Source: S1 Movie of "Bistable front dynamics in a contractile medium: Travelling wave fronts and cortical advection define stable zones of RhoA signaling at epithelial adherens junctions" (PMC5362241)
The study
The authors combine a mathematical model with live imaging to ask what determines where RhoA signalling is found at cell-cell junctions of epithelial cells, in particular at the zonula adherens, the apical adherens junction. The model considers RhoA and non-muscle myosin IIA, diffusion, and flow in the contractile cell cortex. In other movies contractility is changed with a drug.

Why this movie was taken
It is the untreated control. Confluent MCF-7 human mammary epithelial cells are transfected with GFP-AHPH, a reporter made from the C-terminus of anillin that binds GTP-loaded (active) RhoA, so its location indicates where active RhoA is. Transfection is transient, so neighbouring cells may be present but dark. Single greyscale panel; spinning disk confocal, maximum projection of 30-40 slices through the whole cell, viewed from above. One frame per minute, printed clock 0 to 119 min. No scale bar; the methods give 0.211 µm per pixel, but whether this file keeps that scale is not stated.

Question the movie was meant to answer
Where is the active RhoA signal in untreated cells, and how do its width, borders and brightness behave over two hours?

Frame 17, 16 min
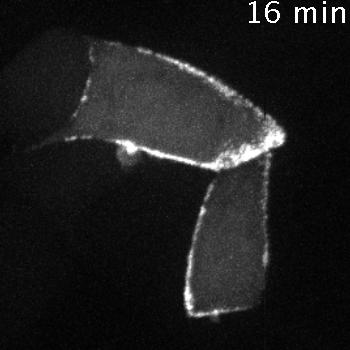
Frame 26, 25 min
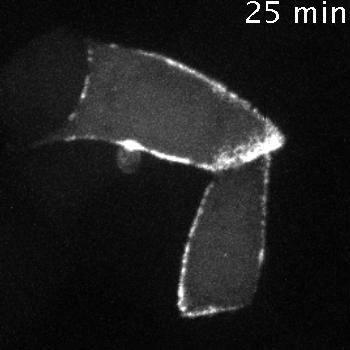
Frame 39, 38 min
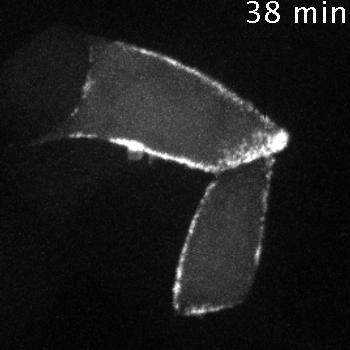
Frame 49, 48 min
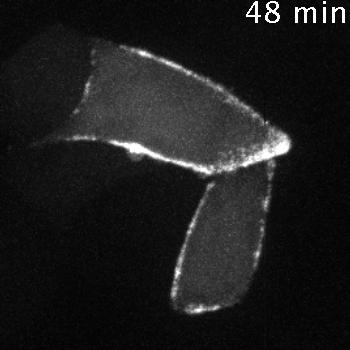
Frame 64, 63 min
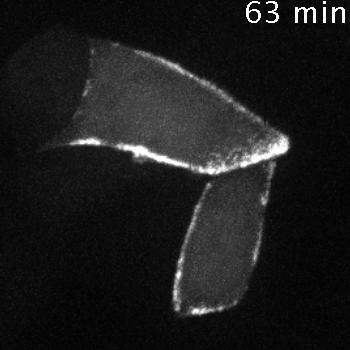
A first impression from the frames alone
A bleb lasting over 90 min keeps active RhoA at its neck and gains it on the lobe only just before it disappears. Seen: a dim lobe swells from an existing bulge at about 12 min, partly shortens at 27-34 min, and persists as a stub that rounds up again. The brightest GFP-AHPH stays at its base. A ring around a dark spot appears in the base at about 92-93 min, bright spots reach the lobe at about 103-105 min, and the stub is absorbed by 108 min. Established: typical blebs in other cells reassemble a RhoA-rich cortex and retract within a few minutes. Inference: this lobe may stall because RhoA activation is held at the junctional neck, so the junction could compete with or block cortex reassembly. A lobe pushed over or under a neighbour is an alternative.

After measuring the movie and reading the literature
A cell-edge bulge lasting almost two hours
In one untreated breast epithelial cell, one small bulge on its edge is visible in all of the first 107 one-minute frames beside a patch of active-RhoA reporter, but the reporter is also on the bulge throughout and the patch outlives it, so whether the patch holds the bulge in place is untested.

What is missing comes first: no stack, membrane, actin or myosin marker, fast imaging or perturbation is available for this lobe, and it is one lobe in one cell in one of four movies. Its identity and cause are therefore inferred.

In this untreated MCF-7 cell a rounded lobe sits on the edge facing a dark or very faint region. It is already there in the first frame, not from 12 min. It swells nearly fourfold by 19 min, shortens over about 15 min, and then remains as a stub until 106 min, present in 107 of 107 frames. Other small lobes in this movie last minutes.

The reporter does not behave as first described. The lobe carries AHPH above cytoplasm for the first 16 min (mean 1.75, peak 3.0), its interior dims below cytoplasm when largest, recovers as it shortens, and the stub stays near 1.4 for an hour. The rise at 102-106 min (1.32-1.65) is within the earlier range, and a larger one at 72-73 min was not followed by loss. The dark spot in the base is a few pixels and recurs. Dim while expanding and brighter while shortening is the ordinary bleb order, though published blebs expand in 10-30 s and retract in 1-2 min.

The base is a real hot spot. On a band almost free of clipping it goes from equal to a control stretch to 1.6 times it. Whether it holds the lobe is mixed. For: base and lobe rise together in the first 35 min (rank correlation 0.69-0.78), a weak link remains later (0.11-0.33), and the base falls 16% shortly before the lobe is lost while the control falls 4%. Against: no consistent lead or lag, reporter on the lobe all along, and a base still 1.4 times control after the lobe has gone. One disappearance cannot show cause.

The likeliest account is a bleb-like hernia that persisted as a stub. Repeated fast refilling is possible but has no positive support: the stub's outline changes no more from minute to minute than plain junction does. A flap over or under the neighbour cannot be excluded in a projection. S2-S4 show no comparable lobe (0 of 3), but are drug, washout or knockdown conditions.

The paper prints the lobe unmarked in Fig 7A and draws its kymograph elsewhere; no discussion was found. Persistent blebs are known in other cells. What is left as new is this combination at an epithelial junction, once. The z-stack and imaging every few seconds would decide.

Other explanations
(a) AHPH-rich base restrains one stalled bleb (first reader): 0.15. For: base brightens with the early swelling and weakens shortly before loss. Against: the premise that the lobe lacks reporter until the end is false, and the hot spot remains after loss. This overlaps with the static stub above, since it adds a cause to it.
(b) Process pushed over or under the dark neighbour, or a vertical flap in projection: 0.15. For: maximum projection, broad base. Against: rounded outline, swelling and shrinking in place. Needs the z-stack.
(c) Out-of-focus neighbour or debris: 0.03. Against: continuity with the edge and moving with it.
(d) Display or compression artefact: below 0.02 for the lobe; clipping does affect the neck values.

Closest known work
Nearest opened: PMC4632591 (opened in part), a bleb model paper: expansion 10-30 s, cortex reforms, retraction 1-2 min, secondary blebs may follow, and model conditions in which blebs do not retract. Same: expand, rebuild, retract, or fail to retract. Differs: model plus a muscle stem cell image, no junction, no RhoA reporter, much faster.
PMC4328143 (opened in passages): stable blebs in zebrafish progenitors at high myosin II contractility. Same: persistent bleb-like protrusion. Differs: whole-cell polarisation and motility.
Not opened, abstracts only: PMC4522647 and PMC13364714 (leader blebs in confined cells); PMC5454083 (blebbing lasting at least 90 min with fast turnover); PMC13213987 (membrane structure at the bleb base); PMC5629210 (zonula adherens contractility, same group).
LEFT AS NEW: only the combination of a lobe of more than 100 min on an epithelial junction with an active-RhoA hot spot at its base, one example; not found in 10 title and abstract searches, which is not proof of absence.

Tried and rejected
Refilling by fast short blebs was my first preference; outline fluctuation no greater than plain edge made me lower it. My first statement that the neck does not follow the lobe at all rested on clipped pixels; the nearly unclipped band shows an early and a weak later correlation. The first side-lobe detector merged with a curved stretch, so the kymograph was used. Automatic transient-lobe search was dominated by cell movement. The rim index includes optical fall-off and cannot show absence of cortex. No distinct dark-spot event at 92-93 min.

